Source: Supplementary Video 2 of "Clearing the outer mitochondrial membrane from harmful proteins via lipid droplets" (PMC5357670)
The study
The authors examine proteins linked to apoptosis and stress (such as BAX, BCL-XL, TCTP and yeast Mmi1p) and a two-helix domain they share, called the V-domain. They ask where these proteins sit in budding yeast (Saccharomyces cerevisiae) and in liver cells, with a focus on mitochondria and lipid droplets.

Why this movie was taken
The paper cites it when discussing lipid droplets inside cells. Two panels show the same field of yeast cells: left, a greyscale transmitted-light image (it looks like DIC); right, green fluorescence on black. Red arrows point to the same three places in both panels; no label says what they mark. The file has no descriptive caption, so the strain, growth condition and green marker are not stated. The green is probably a GFP fusion; a related experiment used Erg6-GFP, a lipid droplet marker, but its use here is unsure. Frame interval and duration are not given. A scale bar is printed in each panel, but its value is not legible.

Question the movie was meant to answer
Where are lipid droplets in living yeast cells, and do their positions stay the same or change over time?

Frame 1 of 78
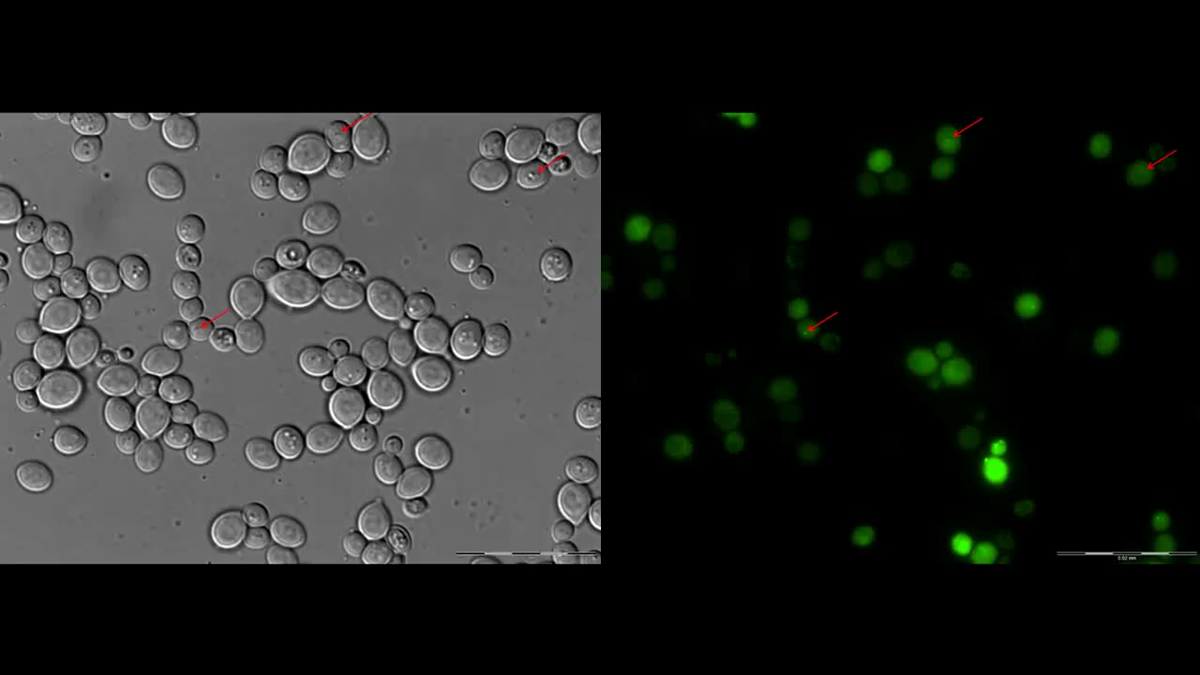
These are budding yeast, which store spare fatty acids and sterols as triacylglycerols and sterol esters inside lipid droplets. From other work, each droplet buds from the endoplasmic reticulum, keeps a phospholipid monolayer coated with proteins such as Erg6, and often stays in contact with the ER, mitochondria or vacuole. These contacts let the cell load droplets when lipid is plentiful and draw on them for membranes or energy. A droplet could therefore be held in place by its contacts or wander through the cytosol, and the movie can test which.

At the start, most cells are smooth ovals, some in clusters with smaller cells attached that may be buds or daughters. Several contain small refractile granules, which could be lipid droplets, though vacuolar granules also look like this in transmitted light. A few small, dark, grainy cells may be stressed or dying.

The green marker, probably a GFP fusion, fills most labelled cells diffusely and gathers into only a few puncta, clearest at the edge of the brightest cell and in its small neighbour. Much of the protein therefore appears soluble rather than droplet-bound. Expression varies from intense to nearly absent, perhaps through uneven plasmid copy number. One frame cannot show whether the puncta move.

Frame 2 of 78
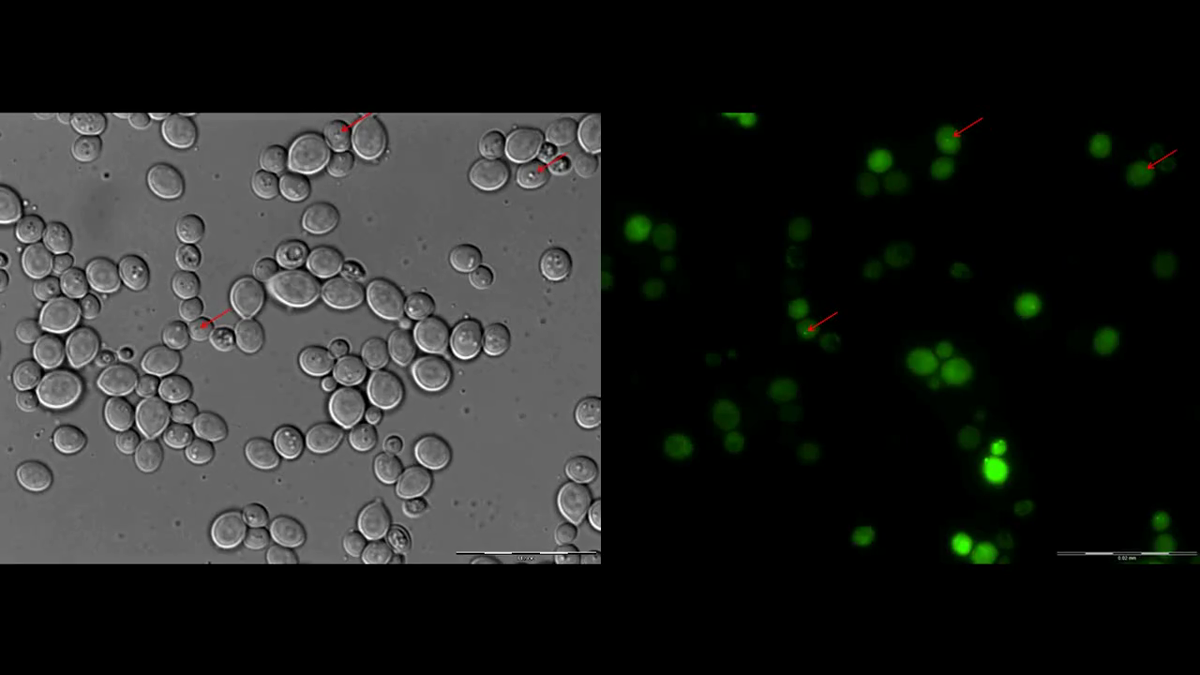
One body inside the horseshoe cell is already mobile over this single step, while most cells and their larger granules stay put. The outer horseshoe of granules holds its shape, but the central body goes from a compact bright spot to a dimmer form displaced to one side by roughly 0.7 µm, taking the printed 20 µm bar as the scale. Neighbouring cells keep their contrast, so the particle itself probably moved, sideways, through the focal plane, or both. The bright granule in the arrowed cell beside the small dark, grainy cells does not move, and neither does the speckle inside the dark, grainy cells.

No cell visibly grows or buds. Two cells in the cluster near the upper arrowed cell shift together by about 0.2 µm, too little to alter their contacts.

The green marker keeps its distribution, diffuse in most cells with the few puncta in place, so there is no sign yet of protein moving onto or off droplets. So far, most larger granules look confined, perhaps by organelle contacts or simply a crowded cytoplasm, and the horseshoe cell's body is the exception.

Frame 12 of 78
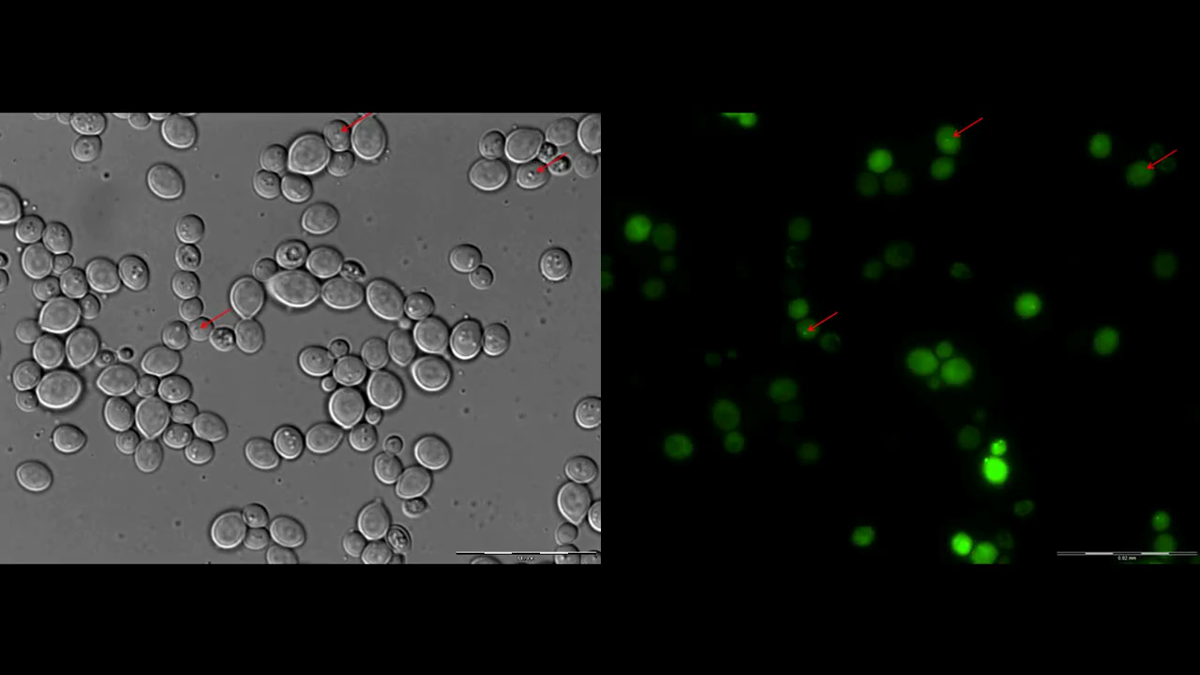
The horseshoe cell's central body keeps wandering inside its compartment, while granules elsewhere stay almost fixed. The body passes from one side of the compartment back toward the middle and changes brightness, as adjacent cells keep their contrast. Such motion with no lasting direction fits thermal jiggling in a confined space better than transport along actin cables. The ring around it could be a vacuole, in which loose particles are known to dance, so this need not be a lipid droplet.

The cell with several bright granules at the arc's far end keeps nearly the same pattern, and the dark, grainy cells keep theirs almost exactly. Their locked contents suggest a stiff or dead cytoplasm; in other work, energy-depleted yeast lose organelle mobility as their cytoplasm becomes solid-like (PMC4850707), but nothing here measures viability.

The two cells in the cluster near the upper arrowed cell creep together by another 0.2 to 0.3 µm toward the oval cell below. Yeast cannot crawl, so flow or rolling on the glass probably moves them. A lone cell near the lower left creeps by a similar amount in a different direction.

The marker image is unchanged down to noise, so it may not be updating, and steady puncta in it say little. No cell visibly grows or buds.

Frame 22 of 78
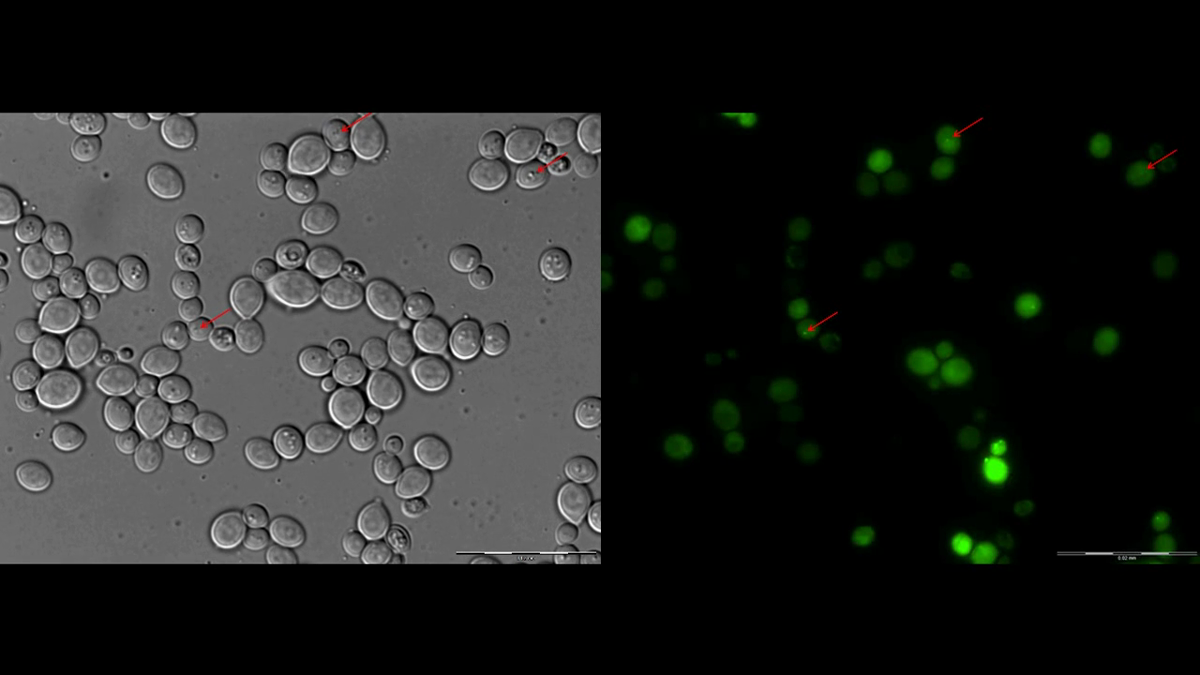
Cells continue to show two kinds of granule behaviour. In the horseshoe cell, the central body goes from a spot near the middle of its compartment to a compact bright spot, fades, brightens again low in the compartment and ends dim and ring-like. Its neighbours keep their contrast, so the particle itself probably tumbles or bobs through the focal plane, more likely than the whole field refocusing. A loose particle in a watery vacuole would do this, which supports the vacuolar reading over a tethered lipid droplet, though no vacuole marker confirms it.

By contrast, the bright granules in the larger cell of the isolated pair, in the arrowed cell beside the small dark, grainy cells and in the cell at the arc's far end shift little and stay in the same part of the cell. These are better droplet candidates, probably restrained by crowded cytoplasm or organelle contacts.

The two creeping cells near the upper arrowed cell move faster now, about 0.6 to 0.9 µm in this interval, and a narrow gap still separates them from the oval cell below. The lone cell near the lower left also keeps creeping, in a different direction, so a single uniform flow does not explain both.

The marker image barely changes while these cells move, so it is probably a still or was recorded separately, and it cannot yet show recruitment or release.

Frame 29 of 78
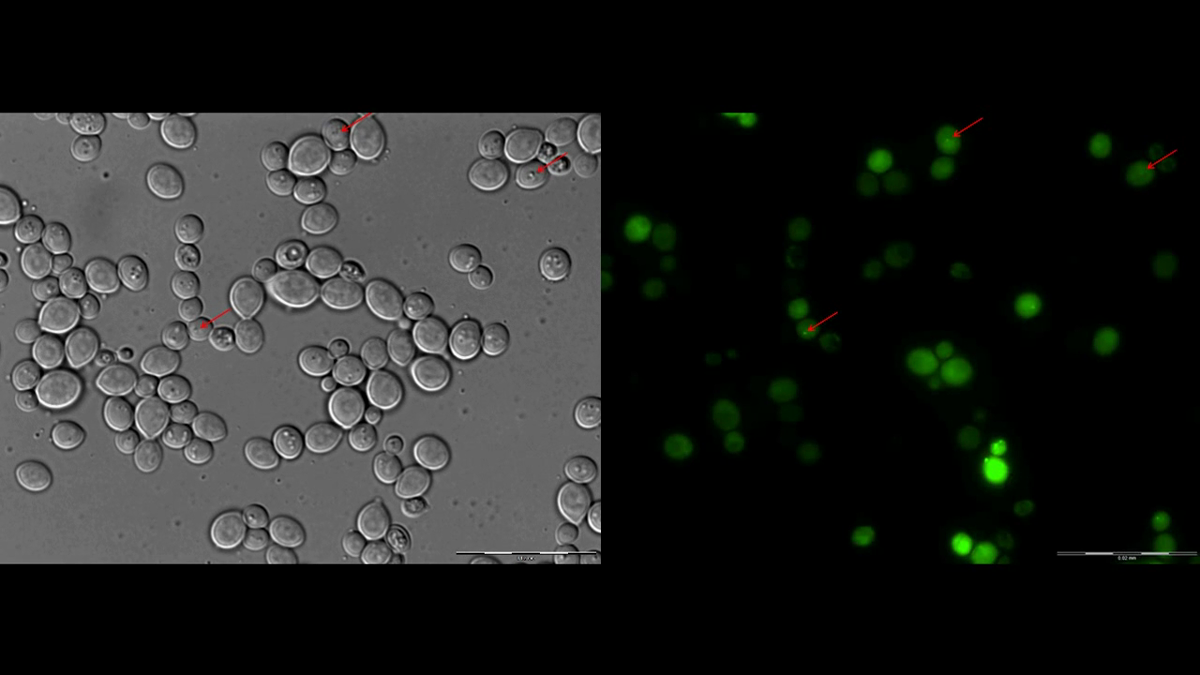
The two cells near the upper arrowed cell complete their approach and touch the oval cell below. They jump together by about 1 µm in the next step after this interval begins, then barely move, and the oval cell stays put. Added to their earlier creep, they have travelled about 2 µm. No bud neck or growth is evident, so a loosely stuck pair that rolled or was pushed by fluid is more likely than budding or separation. Their granules look rearranged afterwards, which rolling could explain without droplet transport.

In the horseshoe cell, the central body passes from a ring-like form through a blurred one to a compact bright spot, again independently of its neighbours, as expected for a loose particle bobbing through focus, probably in a vacuole.

The better droplet candidates look less rigidly fixed. In the cell at the arc's far end, the bright granules dim and change spacing slightly, and those in the larger cell of the isolated pair regroup slightly, yet both sets stay in the same part of their cell. They may jiggle in a small pocket of crowded cytoplasm or on flexible organelle contacts, although a slow focus drift could also dim them.

The marker image does not follow the pair, so it cannot be matched in time to the granules.

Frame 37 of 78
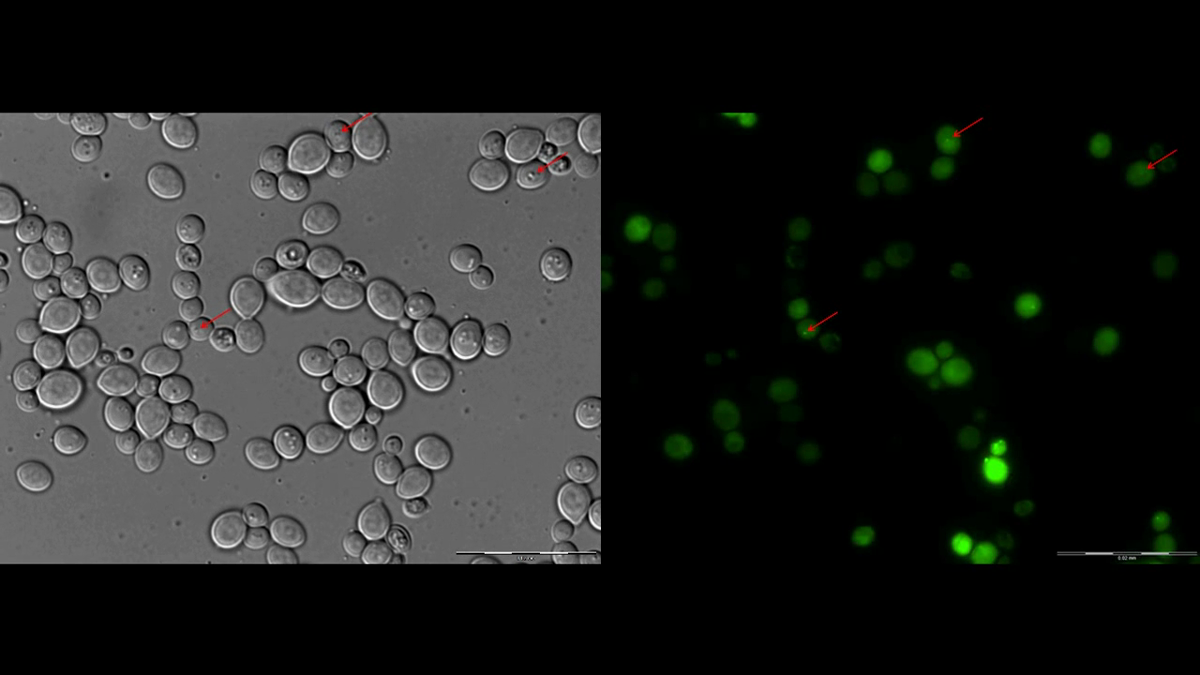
The cells show no biological event here: the transmitted-light sequence is held on one image and then starts again. Nothing moves in it until the last step, when everything that had moved goes back at once. The pair near the upper arrowed cell is again apart from the oval cell below, the lone cell near the lower left is back where it began, and the far-end granules regain their first arrangement. Most telling, the horseshoe cell's central body returns to the same compact bright spot, in the same place, as at the start of the movie. A particle jiggling at random would not be expected to return at the same instant as two sets of drifting cells, so this is almost certainly the same recording replayed. The pair did not swing back or lose contact, and no mother-daughter separation is shown.

What remains real is the single pass already seen: slow creep of a few loosely stuck cells, one freely jiggling body, and granules confined elsewhere.

The marker image does not restart with it. The pair's dim signals sit at the positions the cells had before they moved, so the fluorescence was probably recorded separately, and it has not visibly changed so far.

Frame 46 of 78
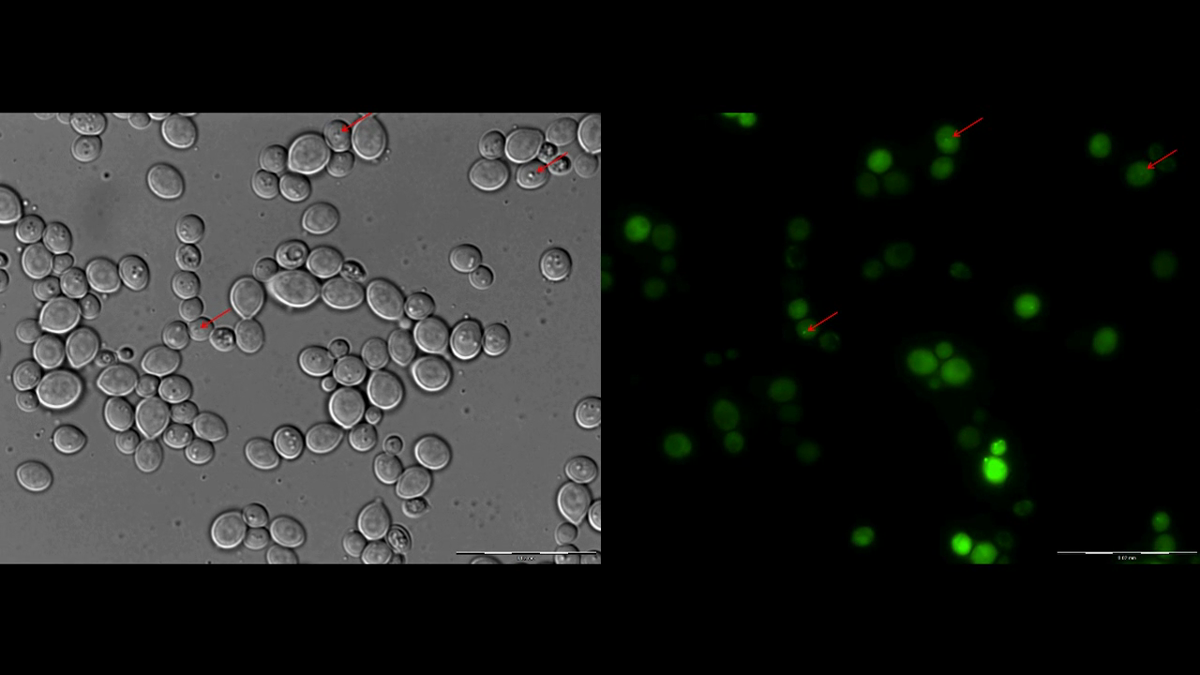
The marker finally changes: it dims by roughly 8% in nearly all labelled cells together. Such even loss is most simply photobleaching, because a shift of protein between cytosol and droplets would redistribute the signal within cells, and protein turnover would hardly run at the same pace in every cell. The fluorescence is therefore a true time-lapse at this stage. The punctum in the central arrowed cell and the one at the edge of the brightest cell stay where they are in their cells, so these marker-bearing structures are held nearly in place, whether or not they are droplets.

The transmitted-light panel is a replay. In the horseshoe cell the central body begins compact and bright, passes through positions skipped on the first showing, and ends in the dim, displaced form seen near the start of the movie. The pair near the upper arrowed cell again creeps slowly, about 0.2 to 0.3 µm. These are not new observations of granule motion.

The arrowed cell beside the small dark, grainy cells keeps its bright refractile granule in the same place. It is a reasonable droplet candidate, probably restrained by organelle contacts or crowded cytoplasm, though staying put does not identify it.

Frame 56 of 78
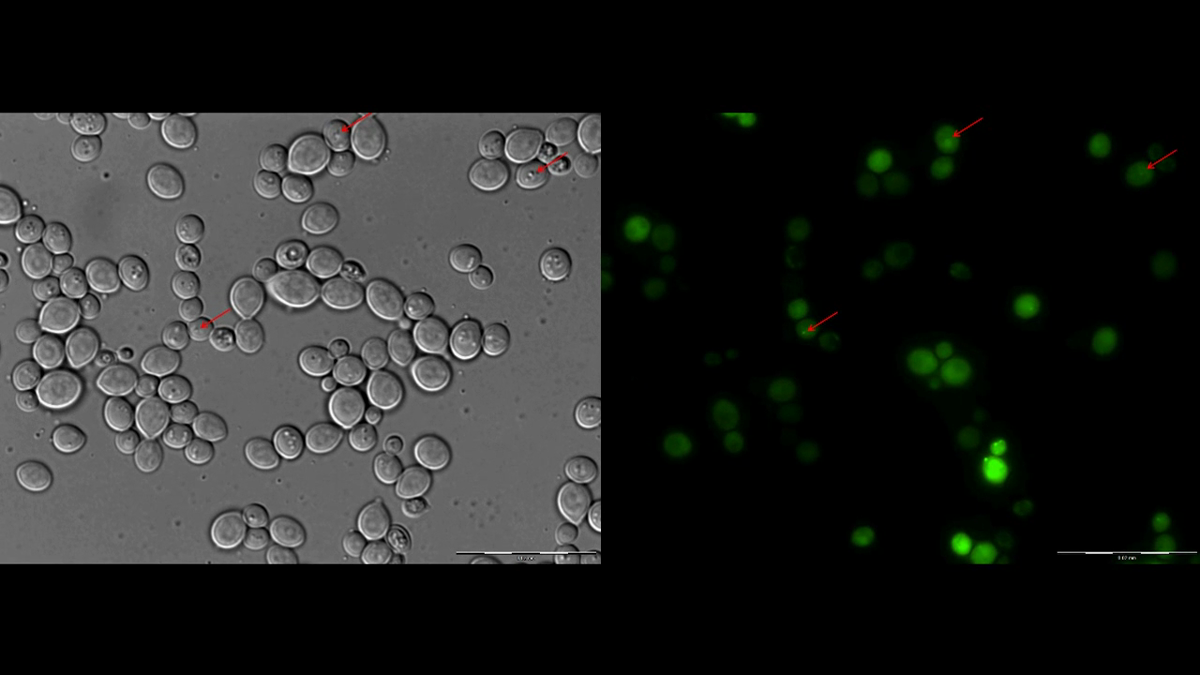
Marker-bearing puncta hold their positions while the signal keeps fading. The labelled cells lose about another 5%, again nearly together, as bleaching would do. The puncta in the central arrowed cell and at the edge of the brightest cell move no more than about 0.15 µm. Both puncta in the brightest cell's small neighbour are still there, one slightly weaker. Over this stretch the structures behave as if restrained, perhaps by the organelle contacts described for yeast droplets or by a crowded cytoplasm, but the marker is unnamed and they need not be droplets.

The transmitted-light replay continues. In the horseshoe cell, the central body goes from its dim, displaced form to a compact bright spot in the middle of its compartment, as it did on the first showing, so this adds no independent support for random motion. The pair near the upper arrowed cell creeps a further 0.2 to 0.4 µm toward the oval cell, also as before.

The bright granules in the arrowed cell beside the small dark, grainy cells, in the cell at the arc's far end and in the larger cell of the isolated pair stay in the same part of their cells. No cell visibly grows or buds.

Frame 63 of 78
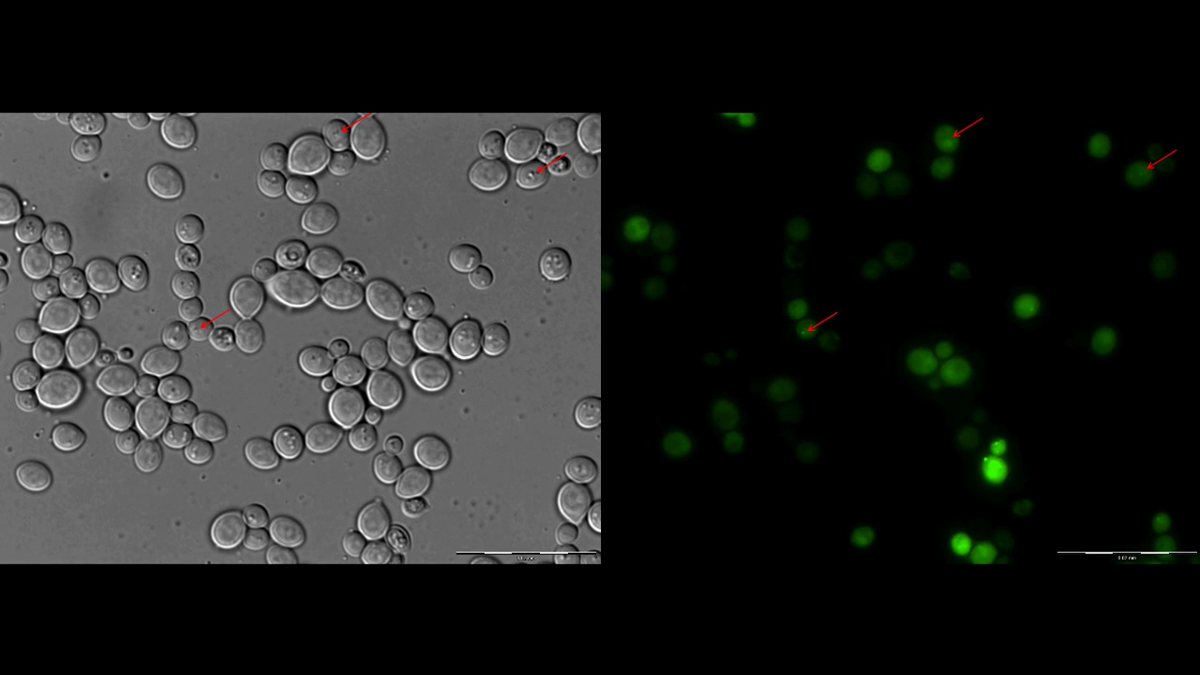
One marker punctum changes on its own. In the brightest cell's small neighbour, the punctum nearer the tip loses about 40% of its contrast, while the other punctum in the same small cell stays sharp and the labelled cells fade by only some 5%. Bleaching alone would dim both alike, so this structure probably moved out of the focal plane; dispersal of its protein is possible but not shown. If the marker is Erg6, it could be a droplet shifting in depth. The punctum in the central arrowed cell only fades with its cell and keeps its place, and the one at the edge of the brightest cell remains sharp. Most puncta are thus stationary, and one is not.

The transmitted-light panel is still replaying its first pass. In the horseshoe cell, the central body goes from its compact bright form to the dim, ring-like one, and the pair near the upper arrowed cell creeps another 0.6 µm, leaving a narrow gap above the oval cell. The refractile granules in the larger cell of the isolated pair stay in place.

The two panels do not match in time: the pair's dim marker signals hardly move while the transmitted-light pair creeps. The punctum therefore cannot be assigned to a refractile granule.

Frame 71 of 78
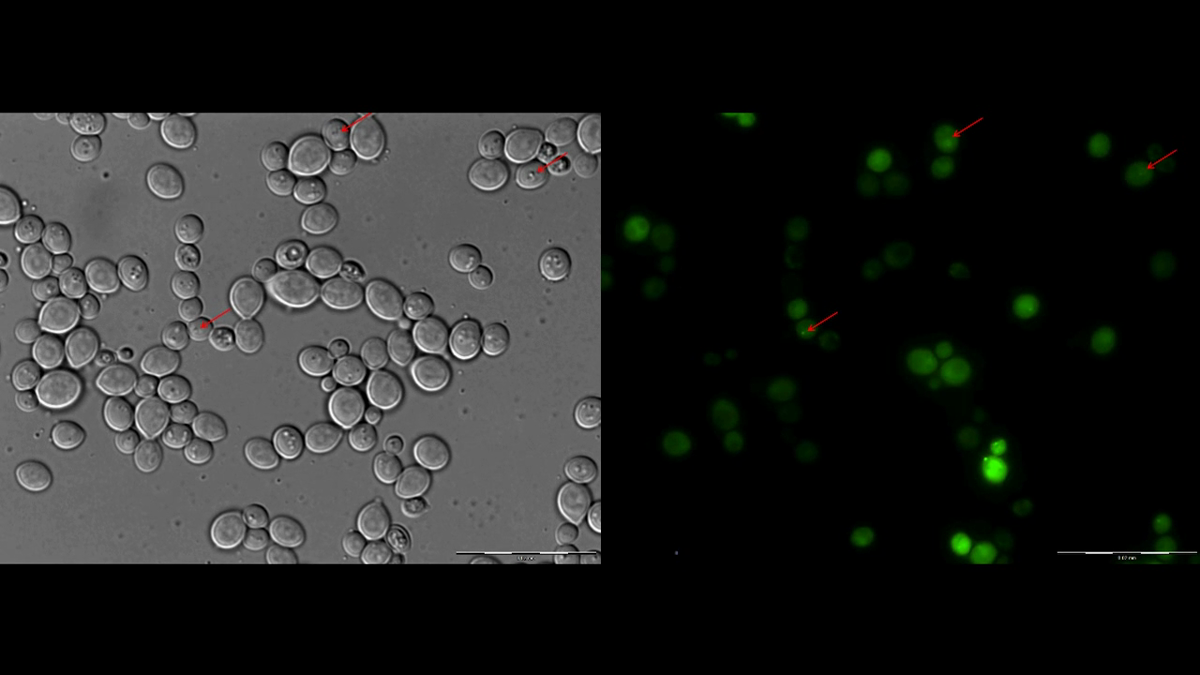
Two cells near the upper arrowed cell again jump about 1 µm and touch the oval cell below, but this is the same contact shown earlier, replayed. The horseshoe cell's central body repeats its sequence alongside, from ring-like through blurred to a compact bright spot, and ends in the same form and place as when the first showing was held. The contact therefore happened once in the recording, through slow creep and a final jump, which fits a loosely stuck pair pushed by fluid or rolling and offers no support for repeated swinging.

The marker keeps fading by about 4%, nearly evenly. The weakened punctum in the brightest cell's small neighbour does not recover, while the puncta in the central arrowed cell and at the edge of the brightest cell remain in place. The pair's dim signals stay within about 0.1 µm, although a lone labelled cell near the lower left has crept about half a micrometre since the signal began to fade. The fluorescence thus comes from a real but separate time-lapse, and its puncta cannot be matched in time to the refractile granules.

The dark, grainy cells keep their internal speckle fixed, unlike the horseshoe cell, which fits a stiff or dead cytoplasm but does not prove it.

